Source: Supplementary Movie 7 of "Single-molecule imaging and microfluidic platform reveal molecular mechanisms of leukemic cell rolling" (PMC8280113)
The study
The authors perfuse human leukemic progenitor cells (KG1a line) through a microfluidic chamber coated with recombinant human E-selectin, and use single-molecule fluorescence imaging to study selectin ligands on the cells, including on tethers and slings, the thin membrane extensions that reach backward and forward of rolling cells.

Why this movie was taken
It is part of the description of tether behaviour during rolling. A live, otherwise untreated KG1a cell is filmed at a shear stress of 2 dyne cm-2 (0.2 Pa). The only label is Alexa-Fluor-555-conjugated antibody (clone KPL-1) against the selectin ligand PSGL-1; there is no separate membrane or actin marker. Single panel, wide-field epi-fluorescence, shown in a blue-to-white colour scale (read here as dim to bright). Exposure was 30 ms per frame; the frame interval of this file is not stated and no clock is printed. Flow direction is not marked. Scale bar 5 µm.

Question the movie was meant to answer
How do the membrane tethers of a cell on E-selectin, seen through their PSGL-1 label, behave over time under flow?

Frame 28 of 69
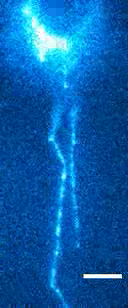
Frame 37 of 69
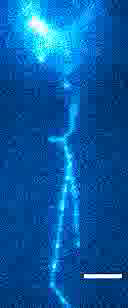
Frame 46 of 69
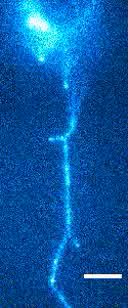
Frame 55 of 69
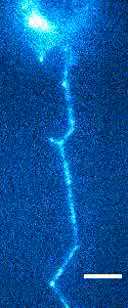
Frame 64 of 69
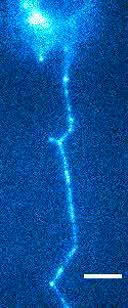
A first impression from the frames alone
The merged network resembles a minimal-length (Steiner) tree: a spur survives only where the angle at the anchor is below about 120°. Seen, angles estimated by eye on the contact sheets: around frame 28 the long tether bends at the first tip by roughly 140° (inner angle) with no spur. By frame 32, when the second tether pulls the stem sideways, the angle has closed to about 105-110°, and by frame 34 a spur has appeared. The spur persists to frame 69, and its three arms meet at roughly 110°, 110° and 135°. At the second tether's tip the final inner angle is about 135°, and there the spur shrinks to nothing. The later corner is also about 135° and has no spur. The distal bend closes from about 145° to about 115°, close to the limit. Established: three fluid tubes under equal tension balance at 120°. Inference: one rule would explain why one spur stays and the other vanishes, which the notes leave unexplained. It would favour fluid, tension-equalised, truly fused membrane over crossed or stuck tubes. The deviation from 120° could report unequal tension, projection or surface friction.

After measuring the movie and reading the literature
Merged cell tethers settle near 120° at one junction
In one movie of a rolling leukaemic cell, the single lasting junction made by merging membrane tethers (1 of 1) settles to nearly equal 120° angles, as expected for fluid tubes pulling equally, but only 1 of the 2 surface anchors bent below 120° grew a side branch, so the proposed shortest-network rule does not hold.

What failed comes first. The first reader proposed that merged tethers form a shortest-length network in which a side spur survives only where the bend at an anchor is below about 120°. Only 1 of 2 anchors bent below 120° has a spur. The distal bend closes from about 138° to 110-113° and stays bare for about half a second; a spur of 3-5 pixels would have been detected. The surviving spur is about twice as long as the shortest tree predicts, and the arm below it is curved. The network is therefore not globally minimal.

What holds is local. Above 120°, 3 of 3 anchors are bare. At the first anchor the bend stays near 143° without a spur, closes to 129°, 120° and 115° over three frames, and a 1.4 µm spur is present in the next. While another merger is still running its junction is uneven, 131/125/104°. Afterwards it settles at 117/122/121°, with bootstrap SD near 1°, though longer windows give up to 116/129/114°. Simulated junctions with other angles are recovered, so the method does not manufacture 120°. At the second tip one spur shrinks away as its angle opens from 15° to 125°.

These are seen in one cell, with one lasting junction, one spur birth and one spur loss. The cause is untested. Near-equal angles suggest near-equal tension in coalesced fluid tubes. A barrier to pulling a new spur could explain the bare distal bend, but it is a rescue after the fact: that bend is sharper than the last angle measured before the other spur appeared. Shared membrane is not proven. Spur and arms carry similar label, against a doubled tube, but the merged trunk in frames 38-41 carries 1.44 times one tether and 0.78 of the two together, which does not decide between fused and merely zipped tubes. Depth cannot be checked in this file.

The paper shows this sequence in Fig. 8a and reports that tethers merge; the text and supplements searched contain no angles. The physics is known: 120° junctions and Steiner trees in endoplasmic reticulum, and coalescence of pulled tubes. The nearest opened review says coalescence in rolling neutrophils is not known. What is left as new is a measured junction in one rolling cell and one counterexample anchor. No resolved junction was found in the four other movies sampled.

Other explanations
1. Strict minimal-length (Steiner) tree everywhere (about 5%). For: junction angles and 3 of 3 bare anchors above 120°. Against: 1 of 2 anchors below 120° bare; spur about twice the predicted length; curved arm.

2. Tubes stuck or zipped together without sharing membrane (about 22%). For: an adhesion zipper also moves and also retracts; trunk label in f38-41 is 0.78 of the two tethers summed, and green trunk 618 exceeds the earlier 475. Against: spur label is not doubled relative to the arms; if the distal segment's rise (376 to 530) is a fair correction the trunk falls to about one tether, but that correction is uncertain.

3. Coincidence of anchor positions, flow drag and surface contact (about 13%). For: n = 1 junction; curved lower arm proves a sideways force; spur length wrong. Against: the junction moved into near-120° and stayed for about 0.5 s.

4. Artefact (low). Alternate frames are strongly compressed and frames 37, 49 are blocky, but angles agree across frames and synthetics show no pull to 120°. Projection cannot be excluded.

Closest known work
Nearest opened: PMC8230032 (Biomechanics of Neutrophil Tethers, passages). Same: two membrane nanotubes brought close merge because it lowers energy, citing Cuvelier et al. 2005. Differs: says it is not known whether this happens in rolling neutrophils; no angles.

PMC10339789 (Lipowsky et al. 2023, passages). Same: 120° contact angles and Steiner trees for fluid tubes under tension. Differs: endoplasmic reticulum; no flow or anchors.

PMC11494354 (ER as an active liquid network, passages). Same: constant-tension tubules, junction angles centred at 120°. Differs: intracellular.

PMC11900186 (migrasomes at tubular junctions, passages). Same: plasma-membrane tubes coalesce into a three-way junction; anchored retraction fibres have near-symmetric junctions. Differs: 120° is assumed in the model; no rolling cell.

PMC8280113 (source, opened). Reports the merger only. Cuvelier 2005 was not opened.

Left as new: a measured junction angle in the tethers of one rolling cell, and one anchor that stays bare below 120°.

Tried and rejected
- Straight-chord fit of the whole tree as the junction measure: the lower arm is curved; its 117/134/109° is reported as adverse.
- Zip-junction fits in f35-39: unstable, legs only about 15° apart; no front speed reported.
- Junction fit at f35: discarded, width diverged. Anchor fits at f15-16: unsteady during the earlier merger, not used.
- Label intensity as proof of fusion: mixed result, colour-mapped compressed video is not calibrated.
- Force-overshoot theory as support for a barrier: searched, no paper found that could be used.
- Repeats in other movies: none resolved.

